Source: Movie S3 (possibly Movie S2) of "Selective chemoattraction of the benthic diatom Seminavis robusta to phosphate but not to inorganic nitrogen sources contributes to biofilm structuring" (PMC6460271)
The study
S. robusta cells (strain PONTON36, about 24 µm) glide on surfaces by excreting extracellular polymers. The authors starve them of dissolved silicate, phosphate or inorganic nitrogen (dN), then film them with aluminium oxide beads (63-200 µm nominal size) loaded with the missing nutrient.

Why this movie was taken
It is a dN test. Cells starved of dN for 12 days were given beads loaded with dN (about 0.54 nmol per bead), which release it into the surrounding medium. The frame label says only "dN-loaded bead"; file order suggests nitrate (S3), but ammonium (S2) cannot be excluded. Single greyscale panel, 12-well plate; no fluorescent marker is mentioned. In the paper's analysis layout the bead is in the middle; the other bright material is not identified. Clock in min:s, 00:00 to 60:00; 361 frames, so about 10 s apart. Scale bar 100 µm.

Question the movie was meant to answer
How do dN-starved cells move and distribute themselves relative to a dN-loaded bead over one hour?

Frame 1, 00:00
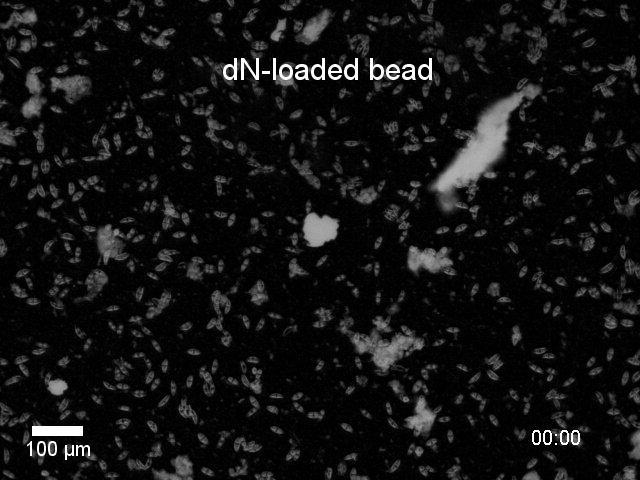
Each spindle-shaped cell is a *Seminavis robusta*, a raphid pennate diatom boxed in silica and adapted to life on sediment. In raphid diatoms generally, polymer strands secreted through the raphe, a slit in the valve, stick to the surface; an actin-myosin system beneath the slit is thought to pull on them, so the cell glides along its long axis and often reverses. Steering would therefore have to come from biasing run length, speed, reversals or turning.

After 12 days without dN, these cells lack the element they need for protein, nucleic acids and chlorophyll, so growth has probably slowed or stopped. The bead offers a local source: small ions diffuse a few hundred micrometres in about a minute, so a gradient should reach nearby cells quickly and then flatten as the bead empties. The test is whether starved cells detect it and gather, ignore it or move away.

At 00:00 the cells lie scattered with no common orientation, mostly single, some in pairs or clumps that may be held by secreted polymer. Many look intact, with structured contents inside the valves. The compact body at the centre, about 65 µm across, is probably the bead, and no ring of cells surrounds it. This is the baseline; one frame cannot show who is moving.

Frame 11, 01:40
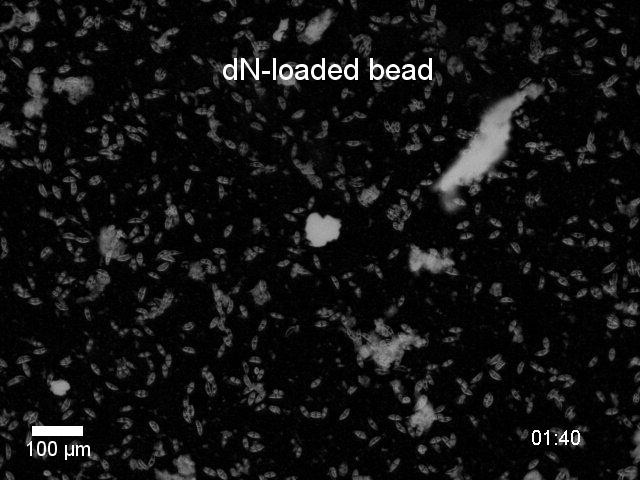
The starved cells are still gliding, so 12 days without dN has not shut down their motility. They probably keep enough ATP from respiration or remaining photosynthesis to run the raphe motor and secrete polymer. About a fifth of them shift by more than 4 µm between frames 10 s apart, in independent directions. The bead and aggregates shift only a few micrometres, mostly together, a drift too small to explain this. Other cells hardly move: a small stack beyond the aggregates keeps its arrangement, while a nearby pair changes its relative angle. Some cells touch an aggregate's edge and leave within tens of seconds, so contact does not always hold them.

No gathering at the bead is visible. Several cells sit along its left side, some of them there since 00:00, and another glides in and stops just below it by 00:40, while its right side stays bare. If the bead is releasing dN, diffusion should already have carried some to nearby cells. The lack of a ring could mean that sensing or a change in steering takes longer, that any bias is still weak, or that the cells do not respond. Undirected gliding would look the same so far.

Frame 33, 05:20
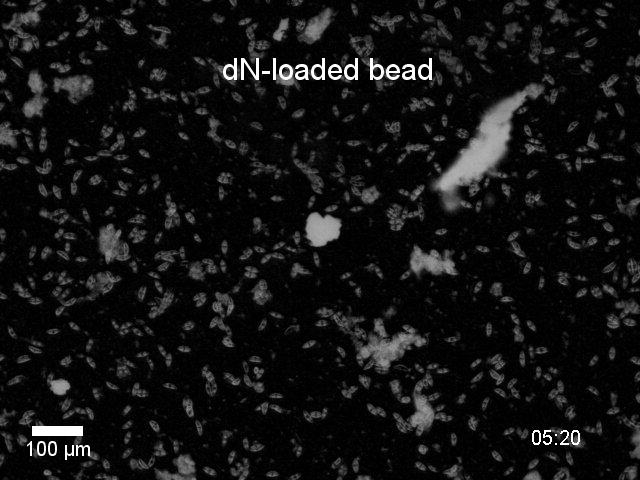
The starved cells keep gliding as actively as before, but they still do not gather at the bead. Within about 40 µm of it their density stays a little below the field average, so the bead has neither a ring nor a cleared zone. At 05:20 the cell that stopped just below it and one on its left have kept their places since the first minute, while another lies just off its upper right edge. Cells elsewhere have changed position and heading in no shared direction. By now, small ions could have diffused across most of this field. Delivery to nearby cells therefore seems an unlikely limit if the bead is releasing dN, although release itself is not visible. A slow sensing step, a small steering bias or no response all remain possible.

Cell-cell contacts are dynamic. The stack beyond the aggregates, which kept its arrangement earlier, is joined by neighbours around 03:30 to 04:10, then opens up and is rearranged by 05:20. Chance encounters and weak adhesion through secreted polymer could explain this. By contrast, the rosette-like group beside the bead persists, and a few cells linger alongside the lowest aggregate. Those cells may be held by sticky material or have paused there; this local retention is not evidence of attraction to dN.

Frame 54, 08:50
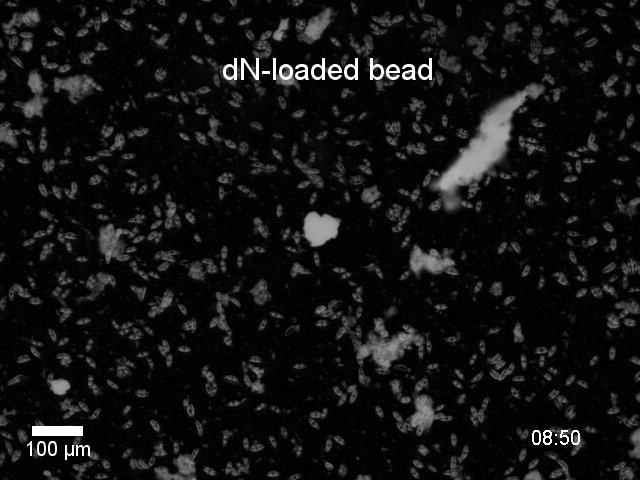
The starved cells reach the bead's edge singly and do not accumulate, but one appears to move the bead. At 08:20 a cell glides in beside the one parked just below and touches the bead's lower edge; by 08:30 it can no longer be seen. Over the next 40 s the bead shifts about 5 µm to the left and turns a few degrees while the aggregates stay put, and a cell emerges at its lower left edge at 09:00 to 09:10, just after this frame's clock of 08:50. The simplest reading is that one cell passed beneath the bead and carried it, since raphe adhesion can transmit force, but the hidden part of the path is not seen. The parked cell below does not move. A few arrivals are expected from undirected gliding, so they do not yet show attraction, though a weak bias would look similar.

Retention elsewhere is mixed. Some of the cells lining the lowest aggregate have left while others stay, and the rosette-like group beside the bead persists but exchanges and rearranges members. Adhesion therefore seems reversible for many cells, which would leave them free to relocate if a dN response develops.

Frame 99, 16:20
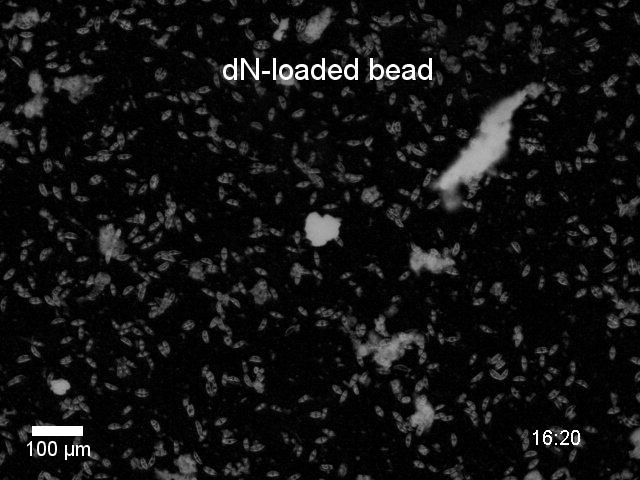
The starved cells are slowing down without building up around the bead. The share shifting by more than 4 µm in 10 s has fallen from about a fifth to about an eighth, and many more now keep their places for minutes. Two stop at the bead: one is in contact with its lower right edge by 13:50, and another settles just above it by about 14:40; both are still there at 16:20. The cells parked below and on its left have not moved either. Sticky polymer or idling motors could hold them, and cells far from the bead are parking too, so these stays are not a dN response.

In other work, Si-starved *S. robusta* accumulates around silicate-loaded beads within 10 min (PMC4742965), so this species can bias its gliding toward a nutrient. In this study's phosphate movie, however, cells turn toward the bead only after about 20 min, so 16 min is too early to exclude a slow response. If the bead unloads quickly, its gradient is flattening; the release rate is not visible here.

Elsewhere, a knot of cells near the lowest aggregates forms around 12:40 and loosens by 13:50. A faint outline nearby, perhaps an empty silica shell, stays in place throughout, which supports active gliding rather than flow as the cause of these rearrangements.

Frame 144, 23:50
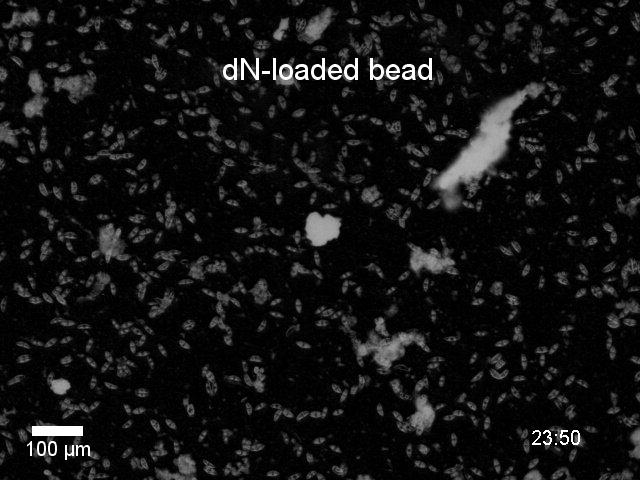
The starved cells still show no build-up at the bead, and more of them have parked. Only about one in eight now shifts by more than 4 µm in 10 s, and roughly 60% of positions stay occupied throughout these 7.5 minutes, near the bead and far from it. The cells parked just below the bead, above it and on its left all hold their places. The one at its lower right edge is still present at 17:40 but gone by 17:50, so even a stay of several minutes is reversible; the bead does not move measurably as it leaves. The parked cells may be pausing, stuck by polymer or saving energy. Reduced motility could slow gathering for much of the population, though some cells still glide across the gaps and could reach the bead.

Below the bead, gliding cells form a loose, end-to-end arc by 23:50; another row beside the bead is in place by about 20:00. Cells may be following deposited polymer trails, or meeting by chance; neither arc points clearly toward the bead. A weak dN bias remains possible, but there is no sign of strong attraction past the 20 min at which phosphate-starved cells begin to respond in this study's phosphate movie.

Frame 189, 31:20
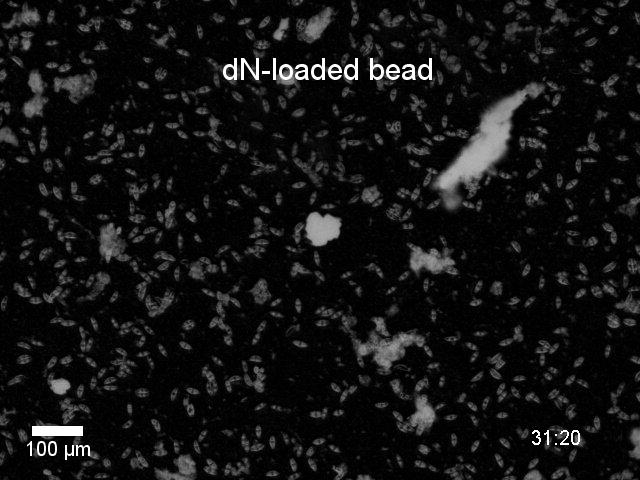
The starved cells remain unattracted to the bead halfway through the hour, and most of its neighbours are simply parked. The two cells close to its left side at 31:20 have been there since the movie began, the one just below it since the first minute, and the one above it since about 14:40. They arrived before any slow dN response could have developed, so their presence reports long pauses or polymer adhesion rather than attraction. Only about one cell in nine now shifts by more than 4 µm in 10 s.

The end-to-end arc below the bead has dispersed, so those cells were neither firmly joined nor held to a lasting shared path, which weakens the polymer-trail idea there. The row beside the bead lasts longer, with most members in place to about 30:00. Meanwhile, well to the left of the bead, cells form a tight parallel stack against a faint clump by 27:40 to 28:50, then loosen by 31:20. Other cells join a comb-like group nearby from about 26:20 and are still there, while a branched chain keeps its layout throughout. Polymer adhesion probably differs in strength or lifetime between contacts.

Failure to gather need not mean the cells take up no dN: membrane transporters could import it wherever it reaches them by diffusion, but uptake is not visible here.

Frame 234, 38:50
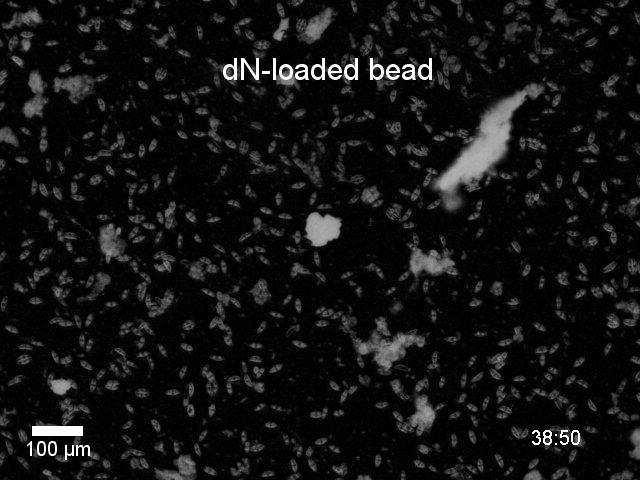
The starved cells are at their least active so far, and they are still not gathering at the bead. At about 32 to 36 min only about a tenth shift by more than 4 µm in 10 s, half the share at the start, and over these 7.5 minutes more than 60% of positions stay occupied. The bead's neighbours are part of this pattern: the cells on its left, just below and just above have not moved. One mobile cell touches the upper left edge around 37:20 and lies just off it by 38:40, an isolated visit that fits chance.

Others still glide, forming a small cluster left of the bead by 38:50. The branched chain remains intact. Parking may reflect firm polymer adhesion or an idle raphe motor, which could save energy. Cells might also stop once a nutrient reaches them: adding silicate to Si-starved *S. robusta* lowers the motile share within an hour (PMC4742965). But the parking here shows no clear dependence on distance from the bead, and cells beside an unloaded bead in a companion movie, though starved of phosphate, slow over the same period. With so many cells stationary, a weak bias would be harder to detect, though strong attraction should still enrich the mobile fraction at the bead.

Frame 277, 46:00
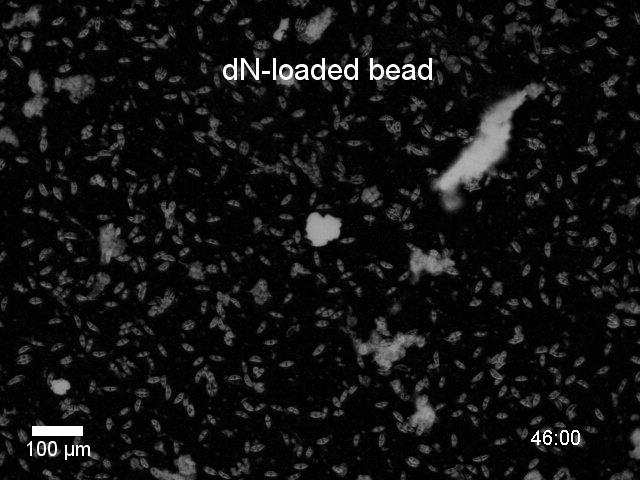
The starved cells begin to move again, but without favouring the bead. The share shifting by more than 4 µm in 10 s climbs from about a tenth at 40 min to more than a fifth by 46:00, near and far from the bead alike. Parked cells can therefore restart their raphe motors, and most were probably idle rather than dead or permanently glued. At 46:00 one cell lies close to the bead's right side, while the long-parked cells on its left, just below and above it have not yet left. There is no ring, and no cleared zone that would suggest strong avoidance.

Away from the bead, contacts form and break more often. The cells around a faint clump left of the bead have mostly left it. A small ring of cells well to the lower left appears by 43:40 and is gone by 44:50. The comb-like group holds until about 44:50, then becomes more compact as cells leave its edge, and the branched chain also shifts slightly.

A rise in speed can itself be a response to chemicals, but this one is not centred on the bead and a similar recovery occurs around an unloaded bead in the phosphate control, so dN need not be its cause. Over 46 minutes small ions can diffuse a few millimetres, beyond this field, so if the bead unloaded early little directional cue should remain.

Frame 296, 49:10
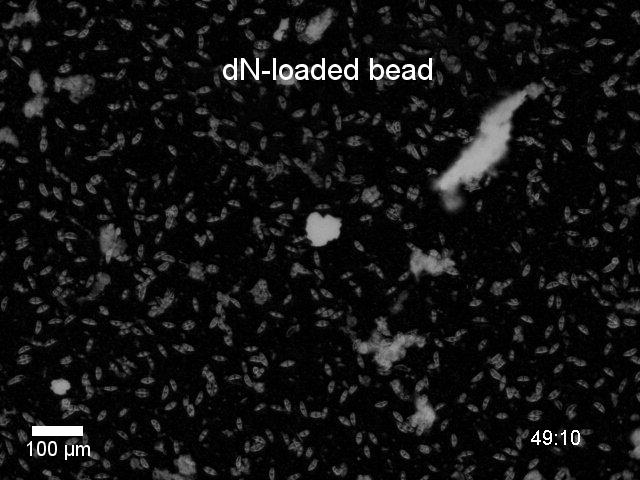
The starved cells keep becoming more active, and long-parked ones now leave the bead's side instead of collecting there. More than a quarter shift by over 4 µm in 10 s. A cell that had rested on the bead's left since the movie began is gone by 47:40, and the one close to its right side at 46:00 has also left that spot. Others touch its upper left edge briefly at 47:40 to 48:20, while the ones just below and just above stay parked. Departure after about 47 minutes shows that this cell was paused or weakly held rather than fixed there. Cells are about equally dense on the bead's two sides within 100 µm, with no side or distance enriched, the pattern expected when gliding spreads cells about with little or no directional bias.

Contacts differ in lifetime. A small V-shaped group left of the bead appears at 48:40, and cells gather above the comb-like group by 49:10. The comb-like group and the branched chain persist, with the chain's lower end rearranging. Polymer adhesion probably holds some cells while others glide past, and with so many now mobile, lack of movement cannot explain the absence of a ring.

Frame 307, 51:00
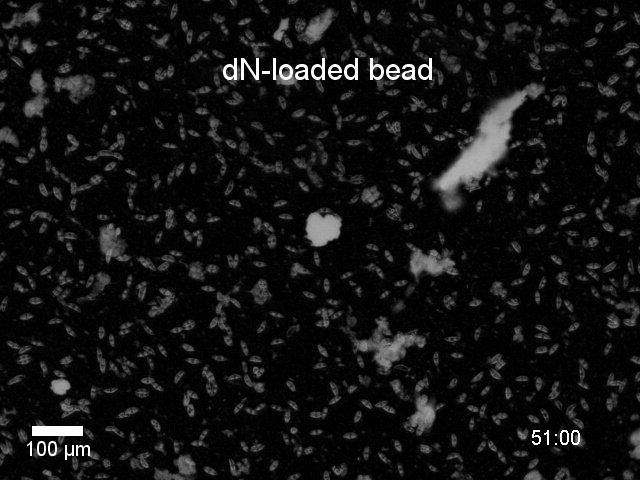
The starved cells glide still more actively, about a third now shifting by over 4 µm in 10 s, without collecting at the bead. The cell parked just above it since about 14:40 moves off its spot by 49:50, and a cell, probably the same one, touches the upper left edge from 50:30 and slides along the upper edge at 51:00. A second cell reaches the upper right edge by about 50:10 and stays near it. The cell just below the bead has not moved since the first minute. Two cells touching at once still fit chance in a population this mobile, and the restart of the upper one shows that it had been paused or weakly held, not retained by dN.

Left of the bead, the small V-shaped group seen at 49:10 comes apart, and the cells above the comb-like group regroup around 49:50 to 50:20, then spread again by 51:00. A hooked cluster farther below also forms and changes shape within about a minute. The comb-like group and the branched chain stay put, so brief and lasting contacts coexist. None of this turnover shifts the population toward the bead, which makes a delayed response still less likely.

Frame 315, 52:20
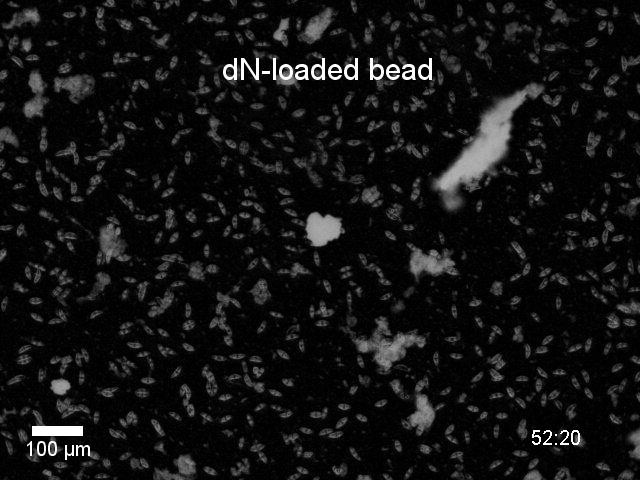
The starved cells keep gliding at a high level, close to four in ten shifting by more than 4 µm within 10 s, with no build-up at the bead. The cell that slid along its upper edge at 51:00 has left that edge by 52:00. A small contact remains at the right edge at 52:20, and two mobile cells lie close to its left side from about 52:00. Just below, the cell that stopped there in the first minute is still in place, so one stationary cell sits amid steady turnover. Such brief or isolated contacts again fit chance visits better than retention by dN.

Left of the bead, cells meet in a small V beside the comb-like group around 51:30 and are still together at 52:10, but have gone 10 s later. That fast separation suggests active gliding soon overcomes weak polymer adhesion. The comb-like group and the branched chain persist, although the chain's lower end keeps changing. The faint, shell-like outline stays put while cells pass, again arguing against flow. Local mixing therefore continues with no enrichment near the bead, though a slight directional bias would need individual tracks to detect.

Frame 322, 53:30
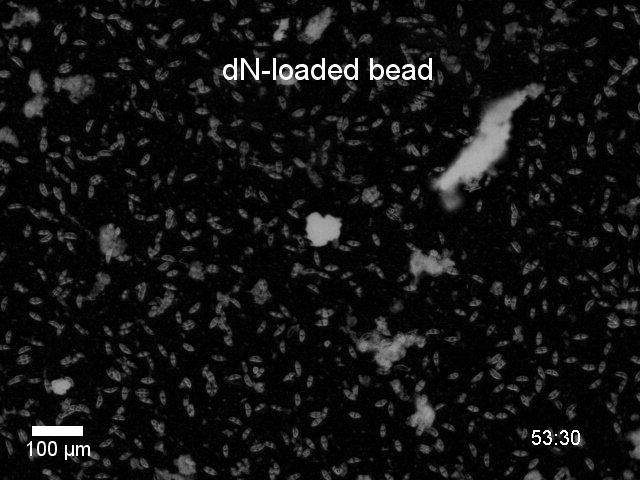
The starved cells keep gliding and swapping neighbours, still with no enrichment at the bead. At 53:30 two cells lie just off its lower right side, where none lay at 52:20, and a couple more lie off its left; the stationary cell below it remains. These new neighbours again fit random encounter, because about four in ten cells now shift noticeably every 10 s.

Most contacts away from the bead are brief. A short, curved file of cells to its left is present at 53:00 and gone 10 s later, and a cell that touches a small clump at 53:10 has left by 53:20. A small end-to-end group farther below also breaks up during this interval. The raphe motor can therefore pull these cells free within seconds, so weak adhesion to each other or to debris is unlikely to be what keeps them from the bead. The comb-like group and the branched chain hold almost unchanged, probably through firmer polymer or idle motors. The mobile fraction remains capable of relocating but shows no visible bias.

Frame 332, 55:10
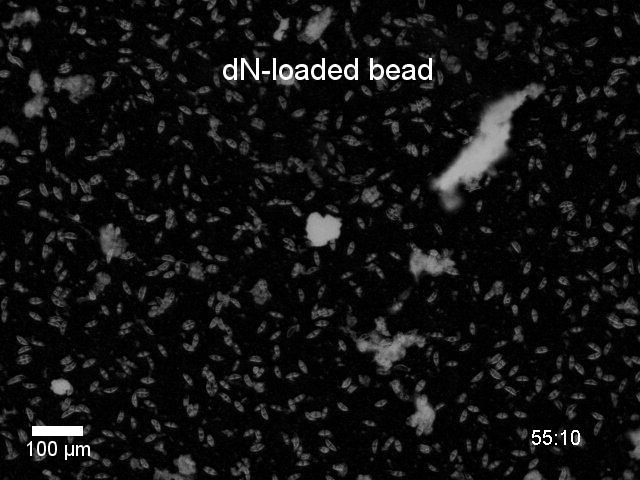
The starved cells are still mixing without enrichment at the bead, even as individual cells come right up to it. At 54:40 cells touch its upper left and lower right edges; by 55:10 the upper left one has moved off, a cell touches the lower right, and others lie just off the upper left, upper right and right sides. The positions change from one 10 s frame to the next, and only the stationary cell below keeps its place. Rapid replacement without a rising number near the bead fits undirected gliding.

Elsewhere, V-shaped pairs form left of and below the bead at 54:40 to 54:50 and have separated by 55:10, while a small clump farther down keeps rearranging its members. The comb-like group and branched chain persist with changes at their edges. About four in ten cells shift by more than 4 µm in 10 s, twice the share at the start, so general loss of motility cannot explain the absence of a ring this late in the hour.

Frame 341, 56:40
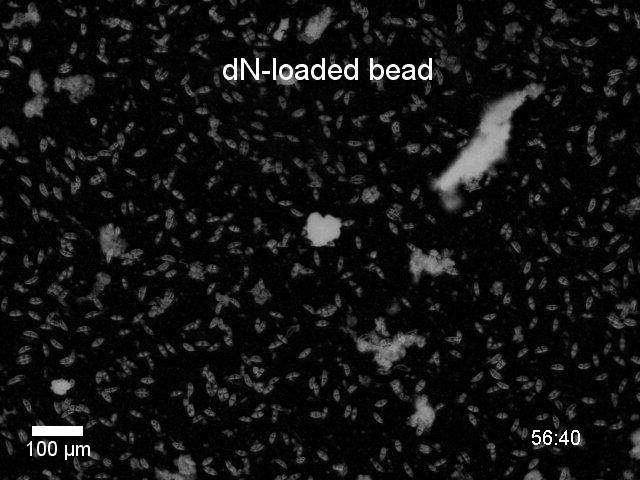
The starved cells are still exchanging neighbours rather than collecting at the bead. At 56:30 cells touch its upper left and right edges; 10 s later those are gone and small contacts show on the left and lower edges instead, with other cells just off the upper left and upper right. None of these visitors is held, so contact with the bead does not by itself stop a gliding cell. Only the cell just below, parked since the first minute, stays.

Just left of the bead, the cells around a faint clump at 55:10 have largely dispersed by 56:40, while a few others now lie loosely between that clump and the bead. Farther below, a short file of cells forms by 55:40 and is gone by 56:00, and by 56:40 cells line up beside a longer-lasting cluster. Such fast exchange fits active gliding with reversible polymer adhesion. The comb-like group and branched chain persist. If a dN gradient remains this late, it produces no enrichment near the bead, though a slight bias in steering would require tracking.

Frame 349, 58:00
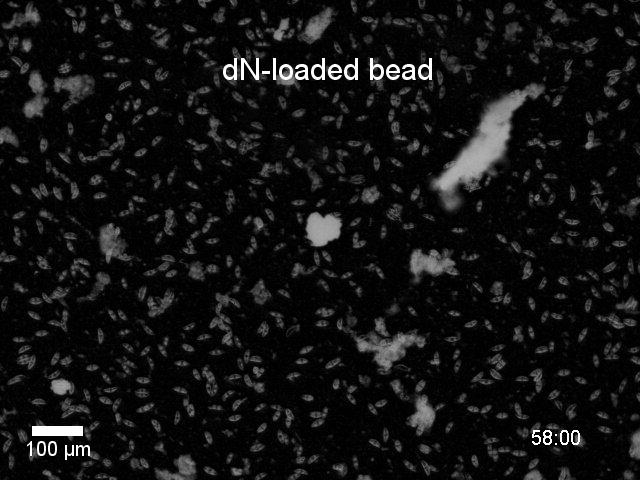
The starved cells keep turning over at the bead's edge without building up there. The contacts on its left and lower edges at 56:40 are gone by 58:00, and a cell that had lain off its lower left since the movie began has also left its place. Two cells now lie a short gap below the bead, one newly arrived beside the one parked there since the first minute; another touches or nears the upper right edge, and a pair lies off the lower right. This fits chance visits and brief pauses better than retention by dN.

To the lower left, the cells lined up beside the longer-lasting cluster at 56:40 have left, but the cluster's core remains. Cells beside a faint elongated clump also disperse, while a small parallel pair near the small bright body gains a neighbour by about 57:20 and keeps it. The comb-like group and branched chain persist. Firmer polymer contacts, or idle raphe motors, probably hold these groups while mobile neighbours pull free. With two minutes left, the cells are still highly motile but show no shift toward or away from the bead.

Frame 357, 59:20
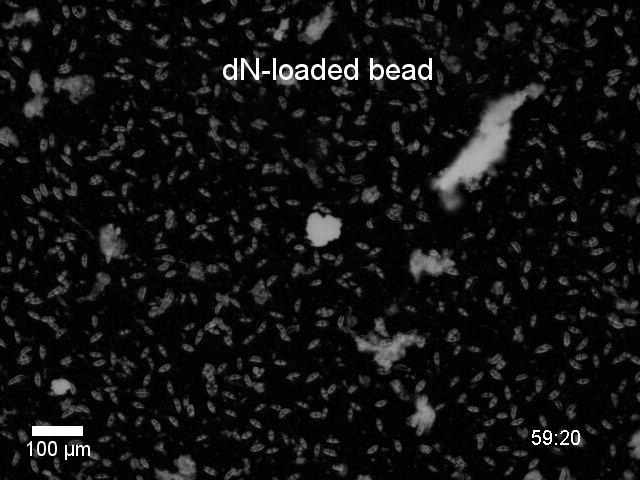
The starved cells near the end of the hour gliding about twice as actively as they began it, and still without enrichment at the bead. At 59:20 two lie against or just off its upper edge, where other cells were already close at 58:00, and a few lie off its lower left and lower right; the stationary cell below remains. The density within about 40 µm stays a little below the field average, as it was at the start, and there is no ring.

Contacts left of the bead remain short-lived. An end-to-end file beside a faint clump is present at 58:10 and gone by 58:30. Farther below, cells pack into a tighter group that is still there at 59:20. The comb-like group and branched chain persist, the chain's lower end again rearranging.

Raphe motility and reversible adhesion are therefore working, so the cells could relocate. Either they do not sense dN, do not couple it to steering, or met a cue too weak or too brief; this movie does not separate these. They may instead rely on transporters to take up dN wherever it diffuses. A weak bias cannot be excluded without tracking and a bead without nutrient as a control.

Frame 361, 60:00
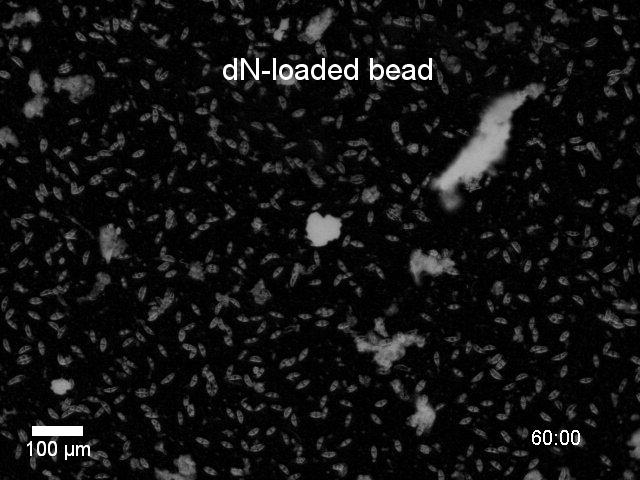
The starved cells finish the hour still gliding and still not collected around the bead. The cells against its upper edge at 59:20 have been rearranged by 60:00: one lies just off the upper left and one close to the upper right edge, with another off the left, a few off the lower right and the long-parked cell below. This is turnover, not a ring.

Left of the bead, a short file of cells trails from the comb-like group at 59:40 and is gone by 60:00. The tighter group farther below loses neighbours within 10 s but keeps its core, and the branched chain persists. Raphe-driven gliding thus outpulls weak contacts to the end, while firmer polymer or idle motors probably hold the rest.

Over this hour, dN-starved cells show no strong attraction or avoidance. In this study's phosphate movie, cells starved of phosphate crowd a phosphate-loaded bead within the same hour, so the strain and the bead method can show gathering when it happens. Because dN release from this bead is not visible, the failure cannot be assigned to sensing or steering rather than to a weak cue.

